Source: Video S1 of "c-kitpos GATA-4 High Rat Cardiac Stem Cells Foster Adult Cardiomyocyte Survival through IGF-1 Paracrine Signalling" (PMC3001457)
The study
The authors isolate c-kit positive cardiac stem cells from adult rat hearts, grow single-cell clones with high or low levels of the transcription factor GATA-4, and culture them with adult rat ventricular cardiomyocytes. They compare cardiomyocyte survival and contractility with cardiomyocytes cultured alone or with rat fibroblasts.

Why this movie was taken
It is the representative movie of the co-culture with a GATA-4 high clone (the text points to clone cCSC4A). From the text, this appears to be the version with both cell types in the same dish; a separate movie covers cells kept apart by a porous insert. Live, unlabelled cells in transmitted light; no fluorescent marker and no colour code. Single panel, 147 frames, 320 by 240 pixels. No clock or scale bar is printed; frame interval, pixel size and day of culture are not stated for the movie. The paper does not say which cells in this field are cardiomyocytes and which are stem cells.

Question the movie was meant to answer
Do cardiomyocytes in this co-culture show contractile activity or not, and if so, which cells and with what pattern?

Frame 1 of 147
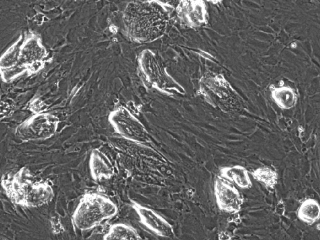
This co-culture probably pairs two very different cell types: thick adult ventricular cardiomyocytes, and beneath and between them a nearly continuous sheet of thin, flat cells, most likely the GATA-4 high stem cell clone. Shape is my only basis for that assignment, since nothing is labelled. A cardiomyocyte contracts when an action potential opens L-type calcium channels, the sarcoplasmic reticulum releases more calcium, and the sarcomeres shorten until calcium is pumped away. Freshly isolated adult ventricular myocytes are rod-shaped and usually quiescent unless paced. In culture many die, but adult rat myocytes that adapt also dismantle their sarcomeres, round down within about two days in serum, and later rebuild sarcomeres as they spread (PMC7353499). The experiment asks whether the stem cells, through secreted factors or contact, keep myocytes alive and contractile.

Here the presumed myocytes are at mixed stages. Some stay elongated with tapered ends, several are rounded and highly refractile, which could mean adaptation to culture, hypercontraction or death, and a few have flattened into broad, granular cells, such as the one in the close-up lying against an elongated neighbour. The underlying sheet is aligned and looks well attached. One still frame cannot show beating; the test is whether individual cells shorten and relax repeatedly, and whether neighbours do so together.

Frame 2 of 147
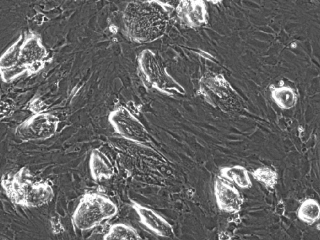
The presumed myocytes keep their outlines over this step, and no whole cell clearly shortens or relaxes. The only changes are faint and local: a small patch of granules near the edge of the oval granular cell alters, and the lower cell of the refractile pair differs slightly more than its surroundings do. A single step cannot say whether either is a movement of contractile origin. The flat sheet between the cells is not tugged, as it probably would be if an attached neighbour contracted strongly.

This says little yet about contractility. A spontaneously beating myocyte spends much of each cycle in diastole, with cytosolic calcium low and sarcomeres at resting length, so two adjacent frames could easily fall between beats. The frame interval is not stated, so I cannot say how much of a cycle has passed. The near-stillness fits myocytes resting between beats, alive but quiescent, or no longer viable, and only a longer run of frames can separate these.

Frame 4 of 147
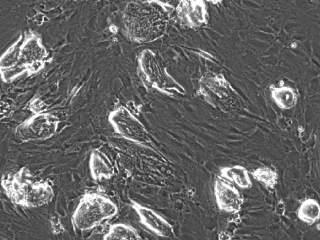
The co-culture cannot be judged for beating between frames 2 and 4, because these frames repeat one captured image and so show the cells at a single instant. The oval granular cell against its small refractile neighbour, the thin processes at its edge and the flat cells around it look unmoved for that reason, not because they were observed resting.

The image still gives a useful reference for the state of the cells. Outlines and coarse internal granules are clear enough in the presumed myocytes that sarcomere shortening, which draws a cell's edges inward and displaces its contents, should stand out against this image later. Whether these cells are in a diastolic pause, with cytosolic calcium low and few cross-bridges cycling, or are quiescent or dead, is not yet tested.

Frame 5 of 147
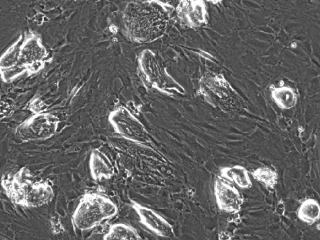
Frame 5 still repeats the image first shown at frame 2, so it adds no new moment in the life of these cells and no evidence that the myocytes are resting. The oval granular cell, the tapered cell and the ragged, refractile cluster necessarily look identical to frame 4.

Beating is therefore untested so far beyond the single step from frame 1. The cells could also differ from one another. The smooth, attached cells are plausible candidates for beating, while the ragged and rounded ones might be damaged or might be living myocytes that have lost their rod form in culture. Appearance alone cannot rank them, because a compact cell can keep working sarcomeres and a well-spread one may have lost them.

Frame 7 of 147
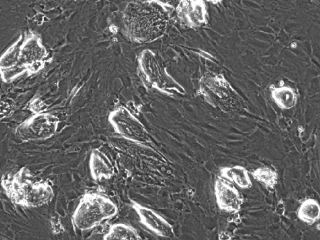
One presumed myocyte now contracts: at frame 6 the lower cell of the refractile pair draws its margins inward around its circumference, most clearly as a darker outer border with a brighter band just inside it. Frame 7 repeats that image. The outer rim of the upper cell in the pair also dips slightly inward at the same moment, either because it is pulled or through a small contraction of its own. Inward movement of a whole outline fits sarcomere shortening better than a change in brightness, but one event without relaxation is not yet a beat.

The broad, spread cell along the tapered myocyte stays nearly at rest. Its two round inclusions, probably vacuoles or lipid droplets, keep their positions, and only a small patch of texture near the tapered neighbour's tip changes. This cell could be a myocyte that has flattened and reorganised its myofibrils, but no striations are resolved to confirm it. The flat cells between them show no clear pull.

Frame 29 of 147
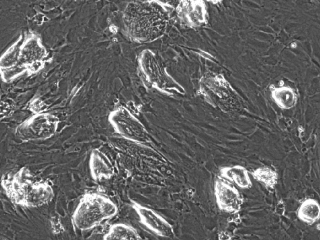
The lower cell of the refractile pair now beats: after relaxing at frame 8 it contracts again at frames 12, 18 and 24 and returns to the same outline each time. Each captured image fills two frames, so this is about one contraction per three images, and the true twitch duration is not resolved. At the strong beat of frame 24, its margins move inward, most on the side facing away from its partner, and the adjoining sheet and debris shift slightly toward it. The cell is therefore mechanically attached, not just flickering.

Other presumed myocytes act alone and weakly. The tapered cell brightens and shifts along one side at frame 12, the elongated cell near the lower edge shows small changes at 8 and 22, and the ragged cell on the far left changes across one region at 16 to 18. These may be local calcium release with partial shortening. The spread cell stays at rest.

The flat cells do not migrate or remodel, which fits a recording far shorter than the tens of minutes that crawling usually takes.

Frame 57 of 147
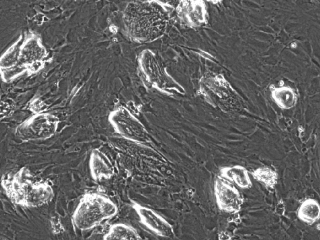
The lower cell of the refractile pair keeps its rhythm, contracting near frames 30, 34, 40, 46 to 48 and 52 and relaxing in between. The visible contractions are smaller than at frames 18 and 24, and several are split between two successive images, as at 34 to 36 and 46 to 48. That is what brief twitches caught off their peak would look like, so a real loss of force is not needed to explain it.

No other presumed myocyte shares this rhythm. Isolated, local changes appear in the elongated cell near the lower edge at frame 34, in the large bright cell on the far left at 34 and 40, in the triangular cell beside the spread cell at 40, and in the ragged cell at 54. Each touches only part of its cell, so partial contraction from local calcium release is a guess. The spread cell keeps its paired inclusions in place.

None of the cells shortens progressively or fails to relax, so there is no sign of developing hypercontracture, the sustained shortening that calcium overload or ATP depletion can cause.

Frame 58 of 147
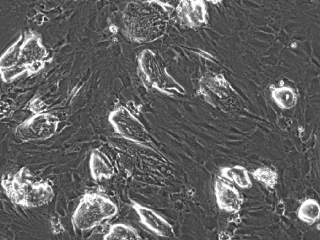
The refractile pair is active at frame 58: the lower cell contracts again, on time after its beat near frame 52, with its outline drawn slightly inward. The upper cell's outer rim dips at the same moment, as it did at frames 6 and 34. It could be pulled by its partner or be contracting weakly itself, but it stays still during most of the lower cell's beats, so regular coupling is not supported.

A rounded cell at the lower edge also shifts part of its rim. The whole image darkens by about 4% at this frame from an illumination or exposure change, but that affects every cell alike and cannot explain movement confined to a few. The tapered cell and the flat sheet away from the pair show no clear shortening. Compact, refractile shape therefore does not mean that a cell here has lost contractility.

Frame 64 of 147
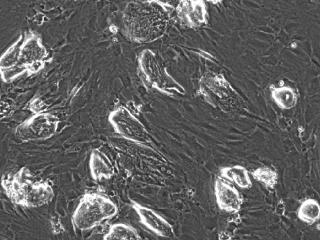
The lower cell of the refractile pair completes a relaxation by frame 62 and contracts strongly again at frame 64. Its width falls by roughly 2.5%, with both margins moving inward, before any lasting change in position could account for it. The sheet beside its free margin shifts very slightly toward it, so some force reaches the cells around it.

The tapered presumed myocyte and the spread cell do not join this beat. The tapered tip stays in place and the spread cell's paired inclusions keep their spacing, so there is no spread of contraction across the field. Unpaced adult rat ventricular myocytes often stay quiescent while alive, because a strong inward-rectifier potassium current holds their resting potential far from threshold. A regularly beating cell among quiet ones could have lost part of that brake in culture, or could be driven by cyclic calcium release; this unlabelled movie cannot say which.

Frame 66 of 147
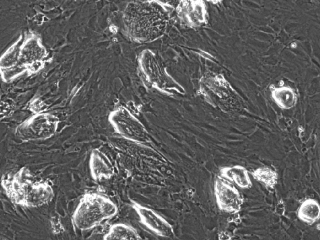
The lower cell of the refractile pair relaxes from frame 64 to 66 and regains its resting width, so the shortening at frame 64 was a reversible twitch and not hypercontracture. Relaxation of this kind requires calcium to be pumped back into the sarcoplasmic reticulum or out of the cell, and enough ATP for cross-bridges to detach, so this cell is very probably alive and energised.

The other presumed myocytes show no matching recovery because they did not visibly shorten. The spread cell's paired inclusions and ridges keep their spacing beside the tapered neighbour's tip. The flat cells, presumably the stem cell clone, show no contraction of their own. Any support they give the myocytes through secreted factors or contact would not be visible on this timescale.

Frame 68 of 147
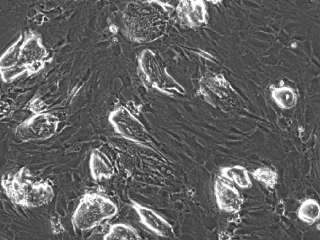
The tapered presumed myocyte begins to change at frame 68: part of its broad body brightens and its internal texture shifts, while its outline barely moves. The lower cell of the refractile pair is at rest between beats, so the two cells are not acting together.

Activity confined to part of a cell would fit a local rise in calcium that shortens some sarcomeres and stretches others in series with them. In rat ventricular myocytes, spontaneous calcium waves have been observed during diastole under calcium overload (PMC8706945). That reading is only a guess here, because nothing in the dish reports calcium and the change is small. A small patch within the oval granular cell also alters. The spread cell's paired inclusions and the flat sheet stay in place.

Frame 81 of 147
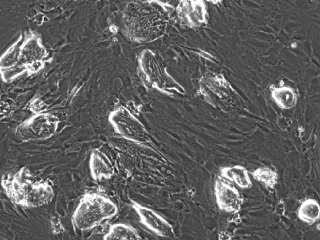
A second presumed myocyte contracts: the tapered cell changes weakly and locally at frame 70, then shortens as a whole at frame 72, drawing its blunt end and both sides inward by about 2% of its width, and is relaxed again by frame 74. The build-up from a local change to a whole-cell contraction suggests local calcium release that spread or triggered an action potential, though neither was recorded.

The lower cell of the refractile pair contracts at frames 70 and 76 and is relaxed at 72, so the tapered cell fires out of step with it. The cells are therefore not sharing one pacemaker or a shared field-wide stimulus. Close contact with the flat cells could in principle couple them through gap junctions, but these beats are not synchronised by it.

The spread cell keeps its paired inclusions at the same spacing although it touches the contracting tapered cell, so it takes up little of the pull. By frame 81 no presumed myocyte has rounded up or detached.

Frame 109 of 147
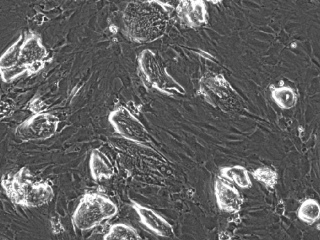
The lower cell of the refractile pair goes on beating, contracting near frames 82, 86, 92, 98 and 104, and it is relaxed at frame 109. The first four contractions look smaller than the one at 104. Beats and images recur at nearly but not exactly matching intervals, so successive images probably catch each brief twitch at a different point.

The other presumed myocytes remain out of step. The tapered cell's blunt end shifts at frame 94, the ragged cell on the far left changes across one region at 96, the elongated cell near the lower edge changes near one end at 84 and 104, and a patch of the spread cell's border near the tapered tip alters at 106. Their small size and irregular timing fit sporadic, partial contractions better than regular electrically driven beats.

Survival and beating remain separable questions. The clone could probably limit myocyte death through secreted factors without setting a rhythm, and this movie does not test either effect.

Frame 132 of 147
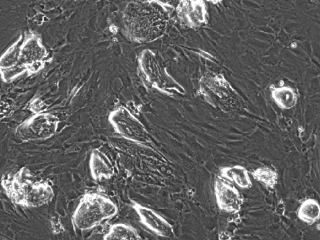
The lower cell of the refractile pair contracts at frames 110, 116, 122 and 128, evenly spaced and mostly strong, and is relaxed again at frame 132. Across these beats its free margin moves inward most, and the debris below it and the sheet beside it shift slightly toward it, so the cell pulls on its surroundings.

The upper cell of the pair does not follow this rhythm, despite lying against it. Its outer rim dips once, at frame 114, when the lower cell is not contracted. The tapered cell shows only a slight change at 114, and the triangular cell beside the spread cell changes at one corner at 110. The spread cell keeps its paired inclusions in place.

A vigorous beat shared across the field is therefore absent, while a regular beat in one cell is well supported. Quiet neighbours may be electrically quiescent, uncoupled, too stiff to shorten visibly, or dead, and the absence of new rounding or detachment does not separate these.

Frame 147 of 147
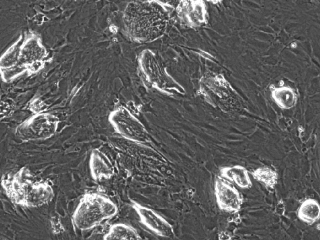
The co-culture ends with one presumed myocyte in contraction: the lower cell of the refractile pair beats at frames 134, 140 and 146, and frame 147 repeats the contracted image. The tapered cell shows a partial change along one side at 146 to 147, weaker than its whole-cell contraction at frame 72. The triangular cell changes at one corner at 134. The spread cell's paired inclusions stay beside the tapered tip, and the flat sheet away from the beating cell does not move.

For the question asked, contractile activity is present. One compact cell beats regularly, at least one more contracts sporadically, and a few show small local changes, each on its own schedule. There is no beat shared across the field. Cells that stayed still may be living but quiescent, or dead. Any survival benefit from the presumed stem cell sheet needs viability counts and cultures without the clone, and contractile reserve would need pacing or calcium imaging.

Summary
This co-culture probably sets adult ventricular myocytes among a sheet of flat GATA-4 high stem cells, though I assign them only by shape. A myocyte twitches when calcium released from the sarcoplasmic reticulum shortens its sarcomeres, and it relaxes as calcium is pumped away.

The lower cell of the refractile pair beats throughout: it contracts 25 times between frame 6 and the end, about every 5.8 frames, and relaxes fully in between. In strong beats its width falls by roughly 2.5%, its margins move inward, and nearby debris and sheet shift slightly toward it. The movie shows each captured image twice, so a beat recurs about every three images and the twitch's true duration is unresolved.

The tapered cell contracts as a whole once, at frame 72, with weaker partial changes near frames 12, 68 to 70, 94, 114 and 146. Several other presumed myocytes show small, irregular, local changes. The flat sheet does not contract, and no cell visibly rounds up or detaches.

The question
Yes, the co-culture contains contractile cells. The lower member of the refractile pair beats regularly, and the tapered cell contracts sporadically and out of step with it. The movements are confined to particular cells and draw outlines inward, while the distant sheet and several rounded cells stay still, so image noise does not explain them.

No beat is shared across the field. The active cells are probably cardiomyocytes, but this is unproven. Without a frame interval there is no rate, and slow sampling could hide a faster true rhythm. The companion movie with inserts also shows local movement in several cells with differing timing, but it is not a control without the clone, so no clone effect can be claimed.

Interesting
1. The regular beater is compact and refractile, not well spread. Adult rat myocytes round down as they adapt to culture (PMC7353499), so rounding need not mean death. Its pull on debris and sheet shows that it is attached. I am fairly confident; sarcomeric actinin staining, a viability dye and calcium imaging of the same cell would test it.

2. The adjacent upper cell does not follow the beat, although its rim dips occasionally, while the sheet on the free side is pulled slightly. The two cells are probably not electrically coupled, or the neighbour is too stiff or too damaged to respond. My confidence is moderate; connexin-43 staining, dye transfer and paired calcium imaging would help.

3. The beats vary in visible strength, weaker around frames 30 to 60 and 82 to 98. Weak beats are often split between successive images, and one repeating waveform explains most of the variation, so sampling at different phases is the likelier cause. Varying calcium release is not excluded. Faster recording with a calcium dye would separate them.

4. The tapered cell's build-up from a local change to a whole-cell contraction, and the shifting patches in the oval granular cell, could be calcium waves, which occur in rat ventricular myocytes during diastole under calcium overload (PMC8706945). My confidence is low. Calcium imaging, and blocking sarcoplasmic reticulum release or pacemaker current, would separate waves from action potentials.

